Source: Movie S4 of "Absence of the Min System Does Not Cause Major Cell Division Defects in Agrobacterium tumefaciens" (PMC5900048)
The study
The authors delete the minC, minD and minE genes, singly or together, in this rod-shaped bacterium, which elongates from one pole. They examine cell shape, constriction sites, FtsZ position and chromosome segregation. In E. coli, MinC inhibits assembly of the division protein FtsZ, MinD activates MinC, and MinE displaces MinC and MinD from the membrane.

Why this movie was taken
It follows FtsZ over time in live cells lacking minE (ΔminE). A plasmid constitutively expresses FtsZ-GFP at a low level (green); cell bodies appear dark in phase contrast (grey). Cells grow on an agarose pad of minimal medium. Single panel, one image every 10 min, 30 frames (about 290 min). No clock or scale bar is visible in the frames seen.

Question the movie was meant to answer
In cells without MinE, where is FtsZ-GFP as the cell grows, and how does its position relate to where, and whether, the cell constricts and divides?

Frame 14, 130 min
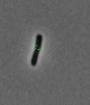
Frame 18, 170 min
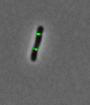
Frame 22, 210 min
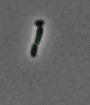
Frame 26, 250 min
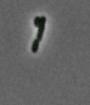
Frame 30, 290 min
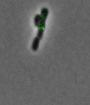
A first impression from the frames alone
A cell with two division-made poles seems to grow from only one of them. Seen: the upper end of the middle cell advances past the short daughter from 250 to 290 min, while the stretch between the short daughter and the lower junction hardly changes. Known: in wild type, each daughter normally inherits one division-made pole, and elongation resumes there. Inference: two flanking divisions give the middle cell two new poles, so it must choose. It seems to use the pole formed first, which also faces the parent's probable growing side. This is a natural experiment on whether pole age, existing polarity or neighbour contact selects the growth pole. Sliding of the short daughter is an alternative.

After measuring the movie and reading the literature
Middle daughter with two new ends grows one-sidedly
In the one Agrobacterium cell lacking MinE that was seen to split into three, the middle cell, whose two ends were both made by division, lengthened mainly in the half whose end was freed first.

What cannot be tested comes first. Showing that a cell with two septum-made ends chooses one for growth needs a wall label or growth-pole marker, and several cells in which septum age, parental polarity and neighbour contact differ. This paper's movies offer neither. There is one such cell (1 of 1), in one of five movies.

Agrobacterium normally elongates from one end, and each daughter restarts growth at the end made by the septum. This delta-minE cell divided at two places, so its middle daughter has two septum-made ends. I measured from the lower tip of the chain, so drift cancels. From frame 26 to 30 the middle cell's upper tip moves from 36.5 to 43.2 px while the notch at the lower junction stays near 13 px. A bend in its right wall stays at 24-25.5 px in frames 25-29, so the added length lies above it. The short daughter's upper edge stays at 34.8 px, so the cell did not merely slide past it. The same approach finds the parent's upper-side growth, matching the authors' asterisk.

Some measurements go the other way. The bend fit fails at frames 21 and 30; another junction measure drifts up to 16.8 px; the lower stretch narrows; and the cell lengthens faster than its parent, 1.67 against 1.09 px per 10 min. Some lower-end growth, perhaps 1-2 px, is therefore not excluded. In frames 22-25 the upper end is hidden.

Cause is inferred. The upper septum finished by frame 20; the lower focus faded over frames 20-24. For some 20-40 min the upper end was the only finished new pole, so ordinary growth there needs no special choice. The upper end also faces the parent's growing side and came free by rotation. One cell cannot separate these.

None of the four other movies has such a cell. By eye, the long daughters of S2, S3 and S5 (3 of 3) extend at their one septum-made end, which is the known rule.

The paper shows this cell in Fig. 5C, third row, with the extended middle cell at 220 min, but marks no daughter growth pole and does not discuss it in the text read. The nearest paper opened describes a middle daughter of delta-popZ Agrobacterium elongating beside a non-growing sister, without stating the end. What is left as new is the end: in this one cell, the half whose septum finished first. I rate it a real, single and confounded example of known new-pole growth.

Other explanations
1. Sliding of the short daughter. For: it rotated in frames 20-24 and its lower edge moves 1.6 px. Against: its upper edge is fixed in frames 26-30, and the tip also advances relative to the lower daughter. 0.04.
2. Growth at both ends. For: elongation faster than the parent's; narrowing of the lower stretch; width-minimum junction moving up. Against: notch-to-bend distance does not rise. A lower contribution under about 1-2 px is not excluded. 0.15.
3. Retained parental polarity (upper end faces the parent's growing side). For: matches the asterisk. Against: nothing here; fully confounded with age. 0.3 as the reason.
4. Neighbour contact. For: the lower end stays against a non-lengthening cell, while the upper end came free by rotation. Against: the upper end was also blocked at first. 0.2 as the reason.
5. Lower septum separated late, so only one usable new pole for part of the time. For: the cells still abut at frame 30. Against: offset notch and no FtsZ focus from frame 24; authors outline three cells and caption two successful divisions. 0.15; compatible with the best explanation.
6. Focus, drift or display artefact. Against: red and blue channels agree, and distances are cell-relative. 0.03.
Reasons 3-5 are not mutually exclusive with the best explanation.

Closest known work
Nearest: PMC5686542 (opened, passages). Delta-popZ A. tumefaciens: two simultaneous constrictions give three cells, 'the small cell in the middle elongates', and the left cell did not grow for 80 min. Same: a middle daughter between two septa elongates beside a non-growing sister. Differs: popZ mutant, simultaneous septa, and the text read does not say which end grows; its figure was not seen. Left as new: in one delta-minE cell, the lengthening is assigned to the half whose septum finished first.
PMC5553026 (opened, passages): PopZ relocates to the new pole within minutes of division; the other daughter accumulates it slowly. Differs: ordinary two-daughter division.
PMC7822825 (opened, passages): S. meliloti RgsS and AmiC select the new pole; mutants invert polarity. Differs: one new and one old pole.
PMC11025332 (opened, passages): Bdellovibrio offspring with two new poles, RomR as an early polarity mark. Differs: another organism, protein polarity rather than growth.
PMC7327166: search summary only (not opened); elongation at the division-made pole in S. meliloti.

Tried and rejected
- Short daughter as the only fixed mark: it rotates and its lower edge shifts 1.6 px; replaced by the middle cell's wall bend.
- Feret length and area of the cluster: confirm lengthening (37.4 to 44.0 px, frames 26-30) but cannot locate it. S2 and S3 automatic lengths contain segmentation jumps and were not used.
- Width minimum as the junction: wanders up to 16.8 px, as stated under the contrary measurements; the notch was preferred because the narrowing lower stretch makes the minimum flat.
- FtsZ-GFP in the middle cell at frame 30 as a polarity mark: rejected, since ring position varies in this strain.
- Literature searches gave no direct report of which end grows in a two-new-pole rhizobial cell; only openly licensed titles and abstracts were searched.

